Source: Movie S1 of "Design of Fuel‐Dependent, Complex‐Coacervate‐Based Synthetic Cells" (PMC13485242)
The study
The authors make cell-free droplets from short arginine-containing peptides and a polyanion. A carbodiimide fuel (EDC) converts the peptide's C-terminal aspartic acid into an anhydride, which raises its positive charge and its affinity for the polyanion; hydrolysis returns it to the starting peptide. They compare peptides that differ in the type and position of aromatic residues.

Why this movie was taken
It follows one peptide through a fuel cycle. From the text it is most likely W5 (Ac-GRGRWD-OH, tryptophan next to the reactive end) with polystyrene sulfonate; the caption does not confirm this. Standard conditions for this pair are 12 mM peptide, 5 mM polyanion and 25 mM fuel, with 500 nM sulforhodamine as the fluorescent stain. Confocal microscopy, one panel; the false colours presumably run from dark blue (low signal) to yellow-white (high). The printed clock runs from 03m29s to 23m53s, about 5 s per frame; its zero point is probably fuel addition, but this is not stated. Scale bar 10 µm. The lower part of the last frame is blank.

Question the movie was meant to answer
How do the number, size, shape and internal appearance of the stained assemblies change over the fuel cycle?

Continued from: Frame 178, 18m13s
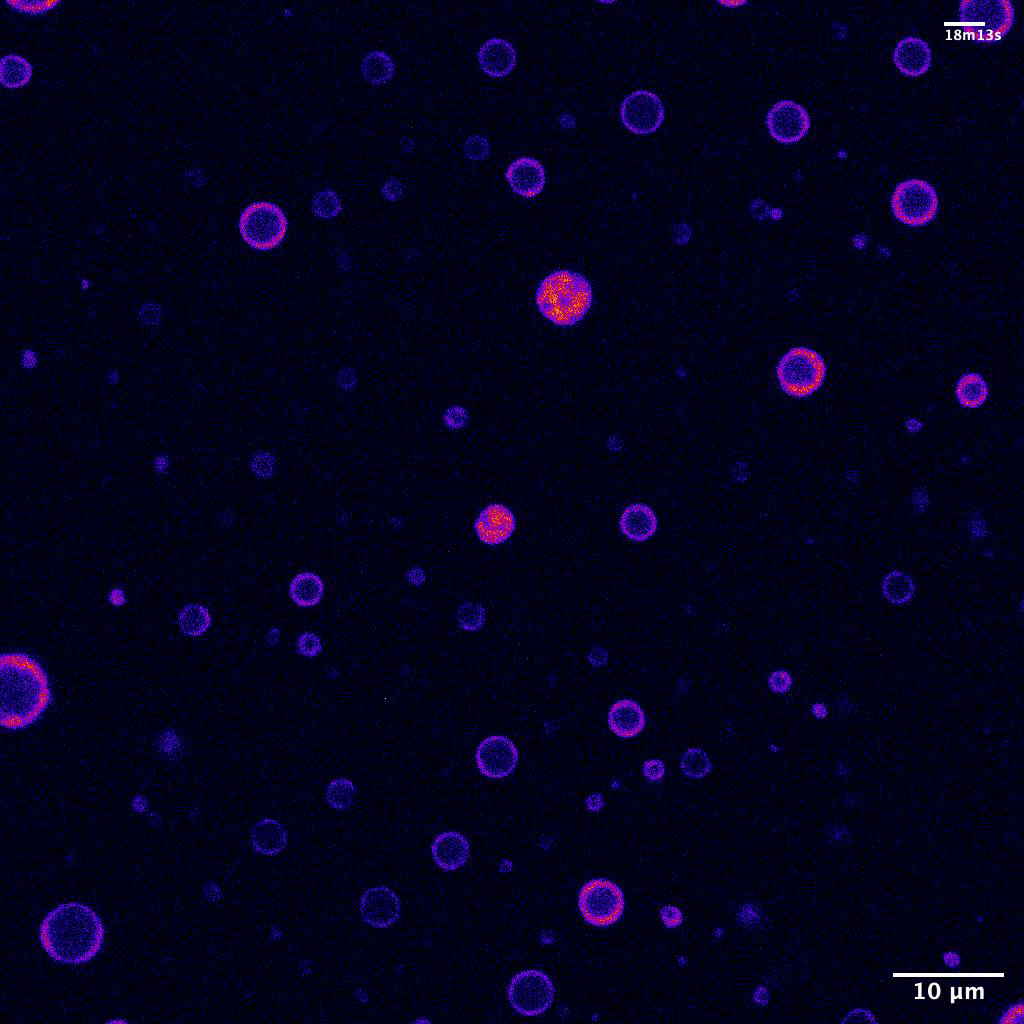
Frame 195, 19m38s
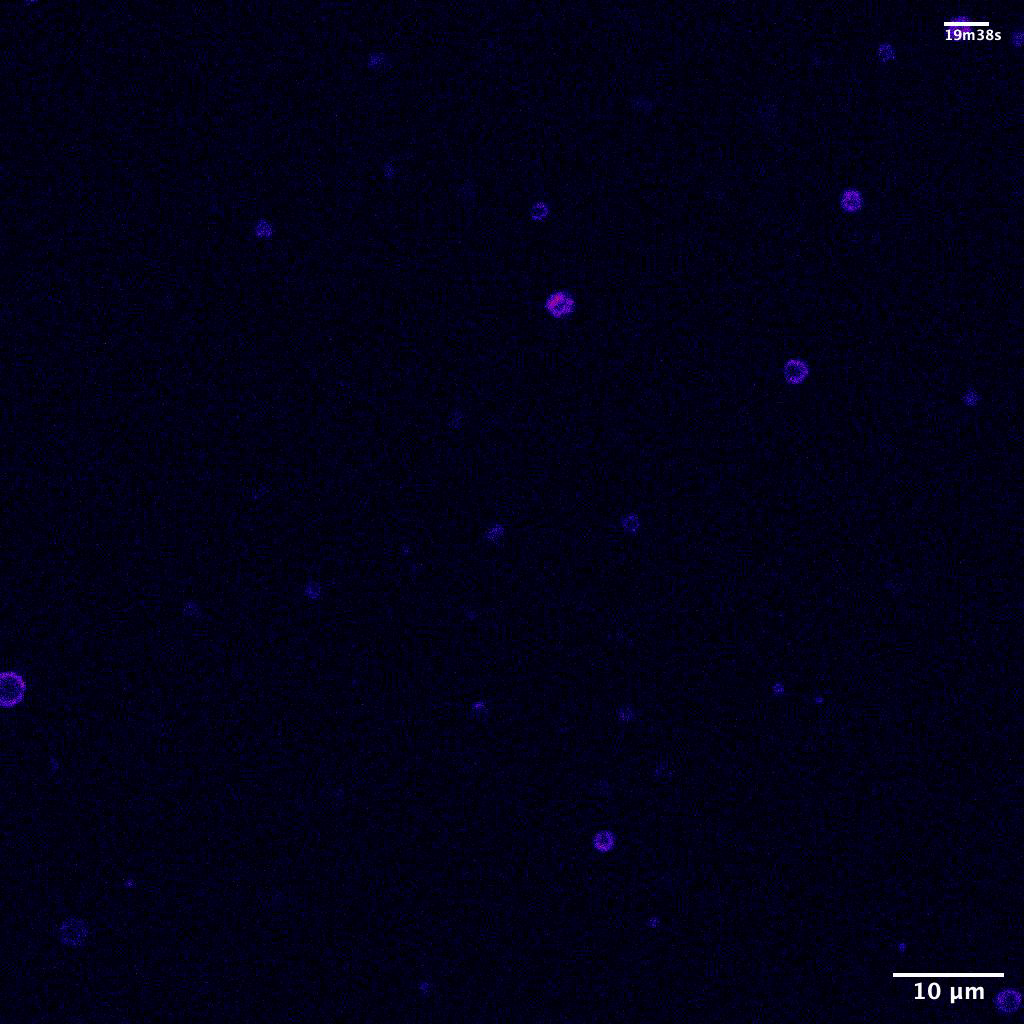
Dissolution is now close to complete: the surviving coacervates are losing dense phase everywhere, and most of the thin shells and small drops seen at 18m13s have vanished. The foamy drop above the centre narrows steadily from about 5 to 2.5 µm, losing over 80% of its outer volume, while the thick-walled shell to its right goes from about 4.3 to 2.3 µm at a similar rate. Probably little fuel remains, so hydrolysis outpaces activation and peptide and polyanion return to solution.

Venting continues during this decline. The foamy drop's spots give way to one off-centre cavity by 18m43s, which is gone by 18m58s; a shell in the upper left widens and thins by 18m28s, then collapses to under 3 µm within 15 s. Remnants are also dimmer, perhaps because the dense phase is becoming more dilute, although bleaching or their small size relative to the optical section could contribute. Some shrinking drops wander several micrometres, and one briefly leaves focus and returns, but defocus cannot explain the population-wide loss.

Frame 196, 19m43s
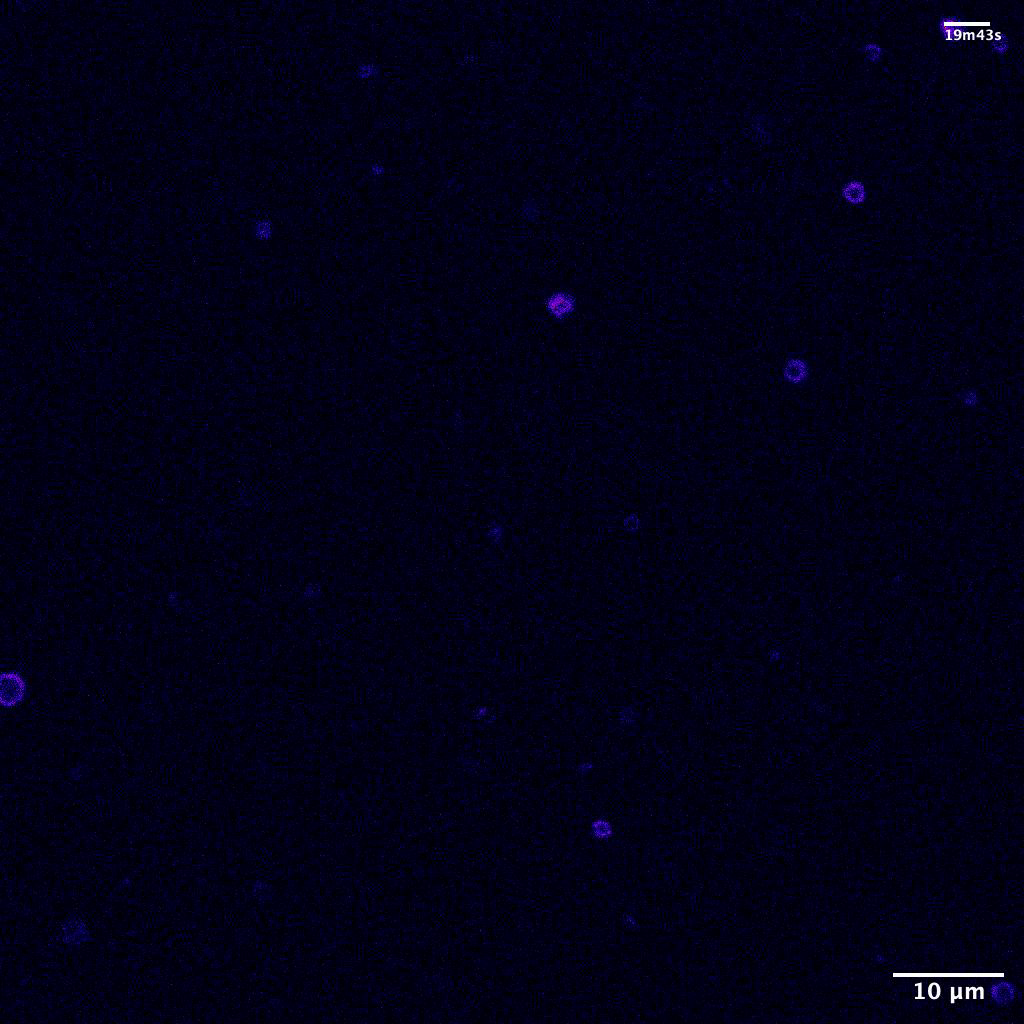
The remaining coacervates persist as a few liquid remnants, with no large step in dissolution during these five seconds. The shrinking drop above the centre and the shell to its right hold their positions and stay close to 2.5 and 2.3 µm wide, and the shell at the left edge keeps its thin wall and open cavity. The dense phase can therefore still enclose dilute solution even though so little of it is left.

The smallest remnants are less stable in this plane. A shell roughly 1.5 to 2 µm wide above the centre drops to a faint haze, and several dim drops fade or appear displaced by 2 to 3 µm. Free Brownian motion could carry micrometre-sized drops that far in this time, so they are probably not attached to the surface. Leaving focus therefore explains these disappearances as readily as final dissolution does, and only the longer decline in number and size establishes net loss.

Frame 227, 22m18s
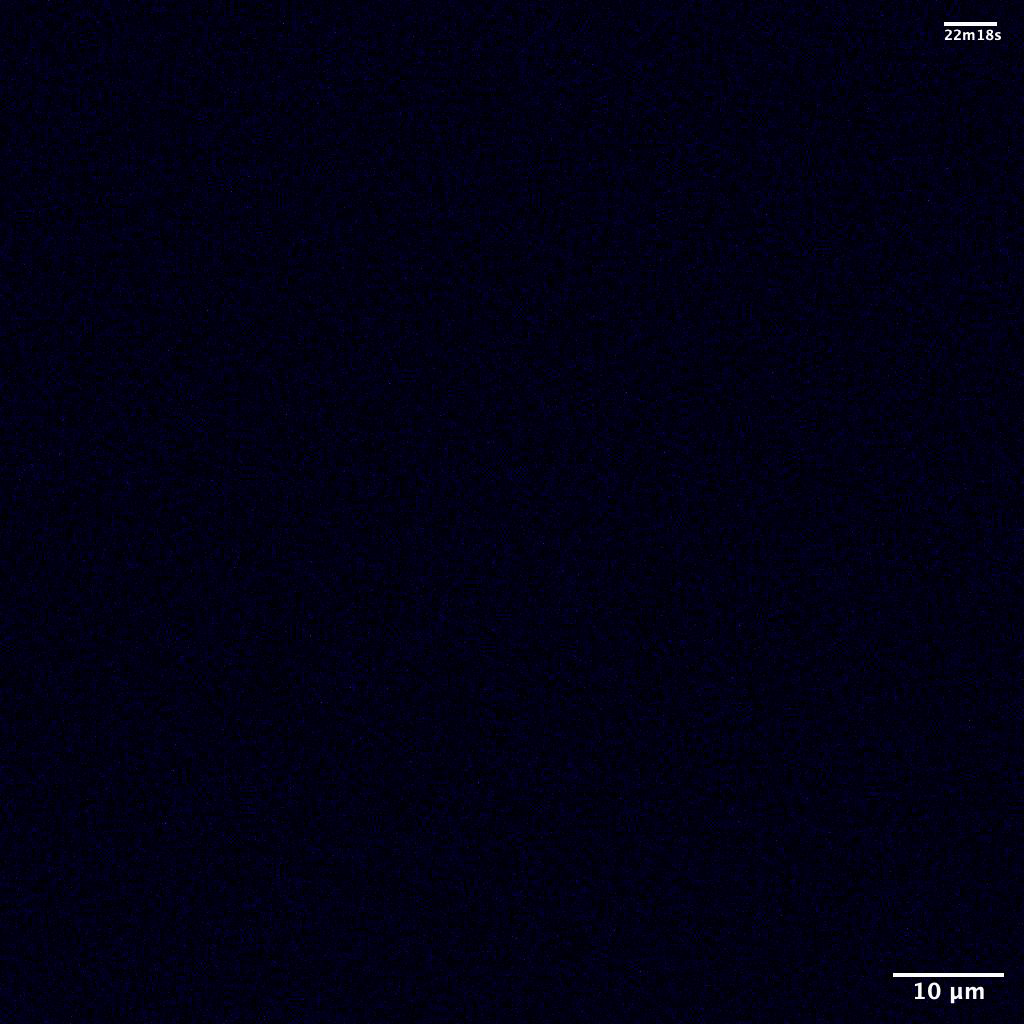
The condensed phase has now disappeared from this plane, so the visible part of the fuel cycle has ended. The last remnants fade together between 19m43s and 20m33s. At 20m08s the drop above the centre, the shell to its right and the shell at the left edge are pale ghosts, still in place and only slightly narrower than before. By 20m33s none can be distinguished, and none returns over the next 1m45s.

Signal falls faster than width, so the dense phase may have taken up water or lost its affinity for sulforhodamine, probably because activated peptide fell below the concentration needed for phase separation. Drops this small also dim simply because they no longer fill the optical section, so the fade alone does not establish dilution. The solution supports dissolution more directly: its sulforhodamine signal is now several times that in the gaps between beads just after 03m39s, as expected if dye left the condensed phase, whereas a focus shift would not raise it. That makes dissolution much more likely than the defocus I left open at 19m43s. No solid residue is visible, so disassembly looks complete here, although some anhydride could remain below the threshold. If the clock starts at fuel addition, the assemblies lasted about 20 minutes.

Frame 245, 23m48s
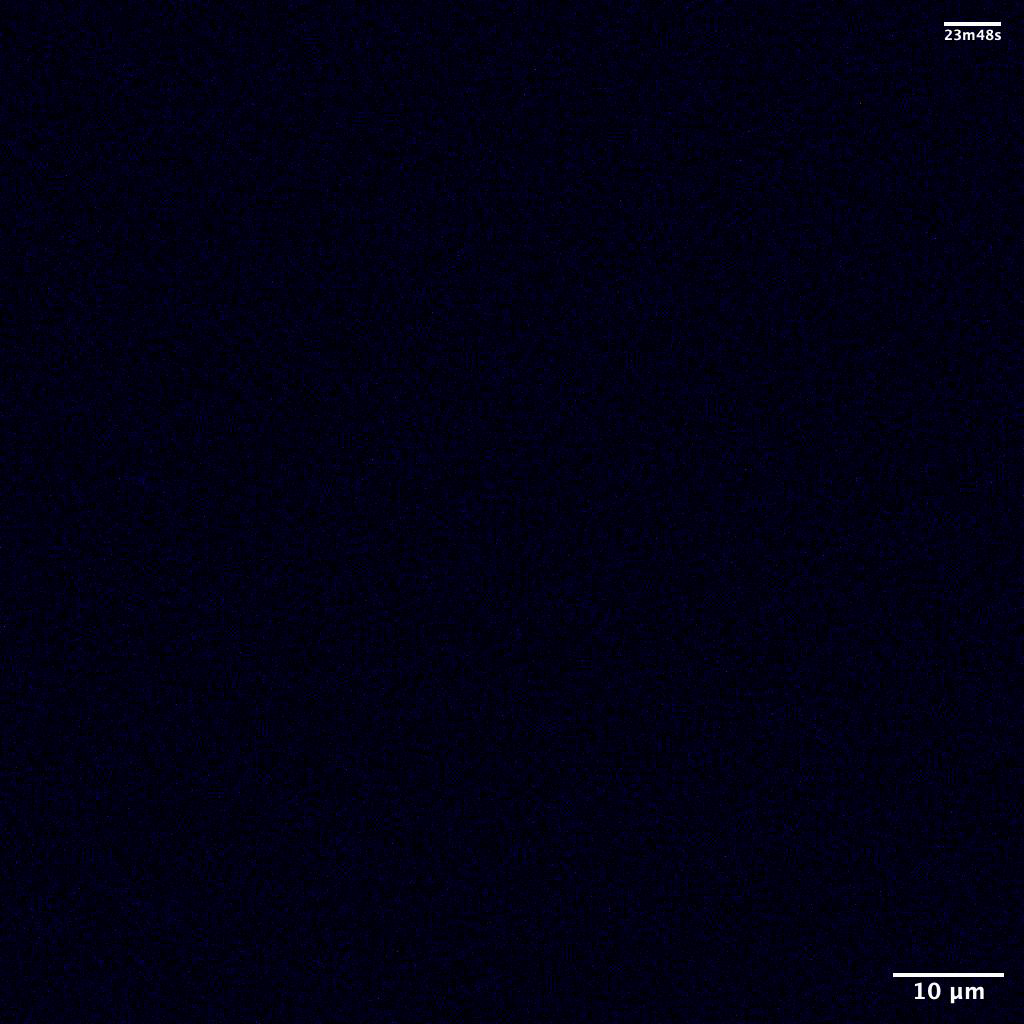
The system stays in its dissolved state: from 22m18s to 23m48s no drop, shell or residue reappears, and the signal is uniform noise across the plane. The condensed phase has now been absent here for more than three minutes, which makes a passing focus shift a still weaker explanation for the final fade, although a lasting one cannot be excluded from a single plane.

Without enough anhydride-bearing peptide, the starting peptide, with its aspartate charges restored, probably binds the polyanion too weakly to condense, so both should remain in solution with the dye spread thinly. The lack of renewed condensation fits spent fuel, but the movie measures neither fuel nor anhydride. Over the whole cycle, sticky bead chains coalesced into liquid drops, hollowed, vented and refilled, then shrank and dissolved. Whether the mixture could respond to a second dose of fuel is not tested here.

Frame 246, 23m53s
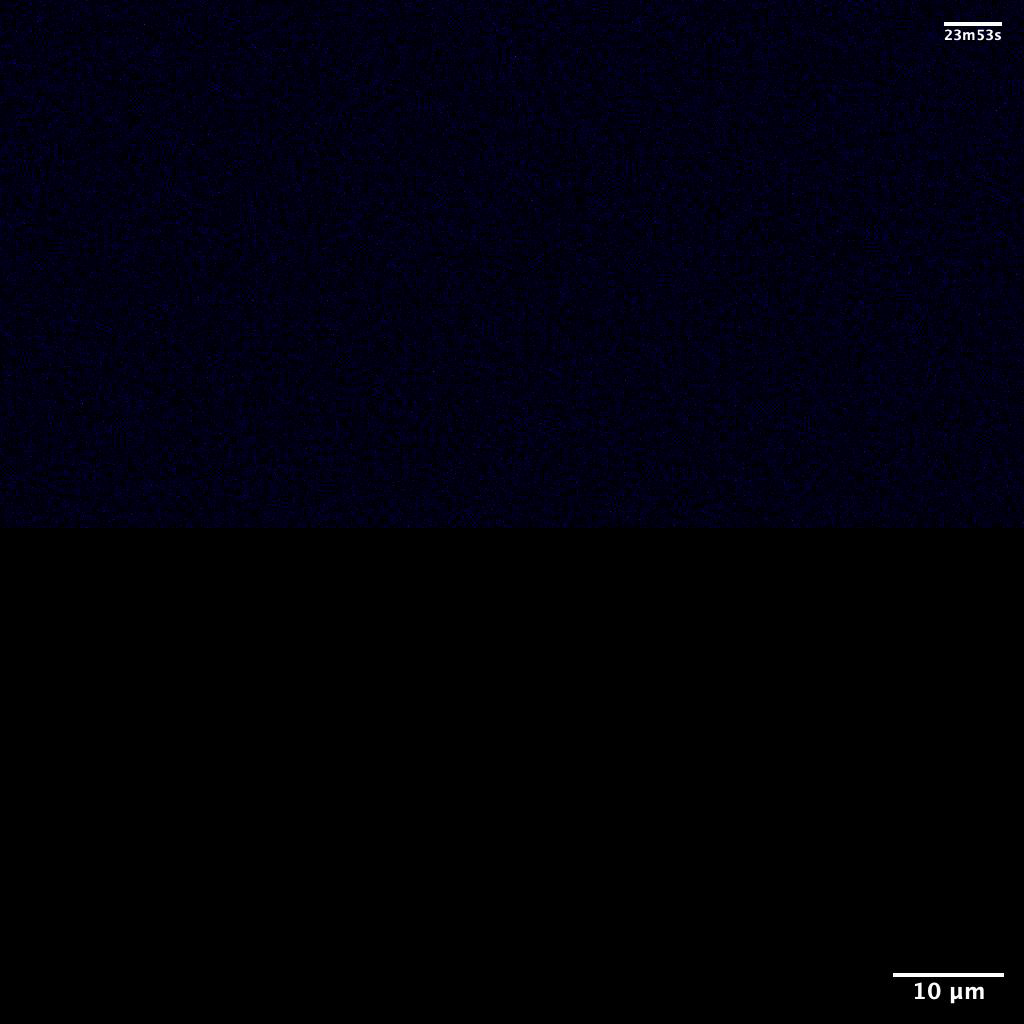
The mixture remains dissolved over these last five seconds: the imaged upper half of the plane shows only uniform sulforhodamine noise, with no drop, shell or residue. The lower half was not recorded, because the scan evidently stopped partway, so its blankness says nothing about the chemistry.

The movie therefore ends with peptide and polyanion probably both in solution, more than three minutes after the last visible remnant. Slow hydrolysis of any leftover anhydride may continue unseen, since the dye reports only condensed material. What this plane supports is a transient condensed phase that coarsened, hollowed, vented and dissolved without visible residue. That hydrolysis drove the later stages remains an inference, because neither fuel nor anhydride was measured here.

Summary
EDC presumably converts the peptide (probably W5) to an anhydride that binds the polyanion more strongly, and hydrolysis reverses this. The movie shows the resulting condensed phase through sulforhodamine, but measures neither fuel nor anhydride. At 03m29s the coacervate is sticky beads of about 1 µm in branched chains. By 09m14s, settling and slow coalescence have made smooth liquid drops, the larger ones 5 to 7 µm across, while isolated drops keep their size. Dye-poor cavities appear at about 10m00s, form inside resident drops by 10m34s, and leave most wide drops as thin-walled shells by 13m44s. Probably, falling affinity releases dilute phase faster than it can escape; fused drops also round off about twice as fast by 12m as before 10m, so the dense phase softens. Net loss starts early: small solid drops shrink from about 12m09s. From about 14m10s shells suddenly contract and their walls thicken, as expected if they rupture, vent and reseal; some then refill. Dissolution dominates by 18m13s. The last remnants fade by 20m33s, and none returns by 23m53s. Spent fuel is the likely cause.

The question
The movie answers the descriptive question clearly for this plane, but the chemical cause only by inference. Assemblies become more numerous (levelling off near 07m) and larger, covering about 3% of the plane at 03m39s, 28% at 09m14s and 44% at 12m09s. Much of this is settling into the plane, so total number and mass are unknown. Shape goes from lobed chains to round drops (09m14s), and the interior from uniform to hollow or foamy (13m44s). Hollow bodies reach roughly 10 to 12 µm, then vent, shrink and thin out to a sparse population (18m13s), with nothing left from 20m33s. The solution ends several times brighter than the gaps just after 03m39s, which supports dissolution over loss of focus. The half-recorded last frame adds little, and formation before 03m29s was not recorded.

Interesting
1. Single shells vent and refill repeatedly, one in roughly 35 s (16m33s to 18m13s). Repeated expulsion and collapse is known in a related fuelled coacervate (PMC10582082). In this paper's two other movies, by contrast, many shells end as open crescents or fragments. Perhaps the dense phase here flows fast enough to reseal, or has higher interfacial tension. I am fairly confident of the cycles, less of the cause. Fast volumetric imaging with a tracer dye in the solution would show whether pores open, and measuring viscosity and interfacial tension across the peptides would test resealing.

2. Cavities start in wide drops, then reach smaller ones: at 12m09s about 90% of drops 4.5 to 6 µm wide are hollow, a third of those 3.5 to 4.5 µm, and none below. Wider drops also hollow sooner in the related system, where a core starved of activated peptide is proposed (PMC10582082). Small drops shrink without hollowing, as if released material escapes them directly. I am moderately confident, since optical sections can hide small cavities. Size-sorted drops imaged in 3D during controlled fuel decay would test it.

3. The last remnants lose signal faster than width (19m43s to 20m33s). The dense phase may take up water before it disperses, but confidence is low because drops this small under-fill the optical section and focus could contribute. A labelled polyanion and label-free refractive-index imaging would separate dye loss, dilution and defocus.

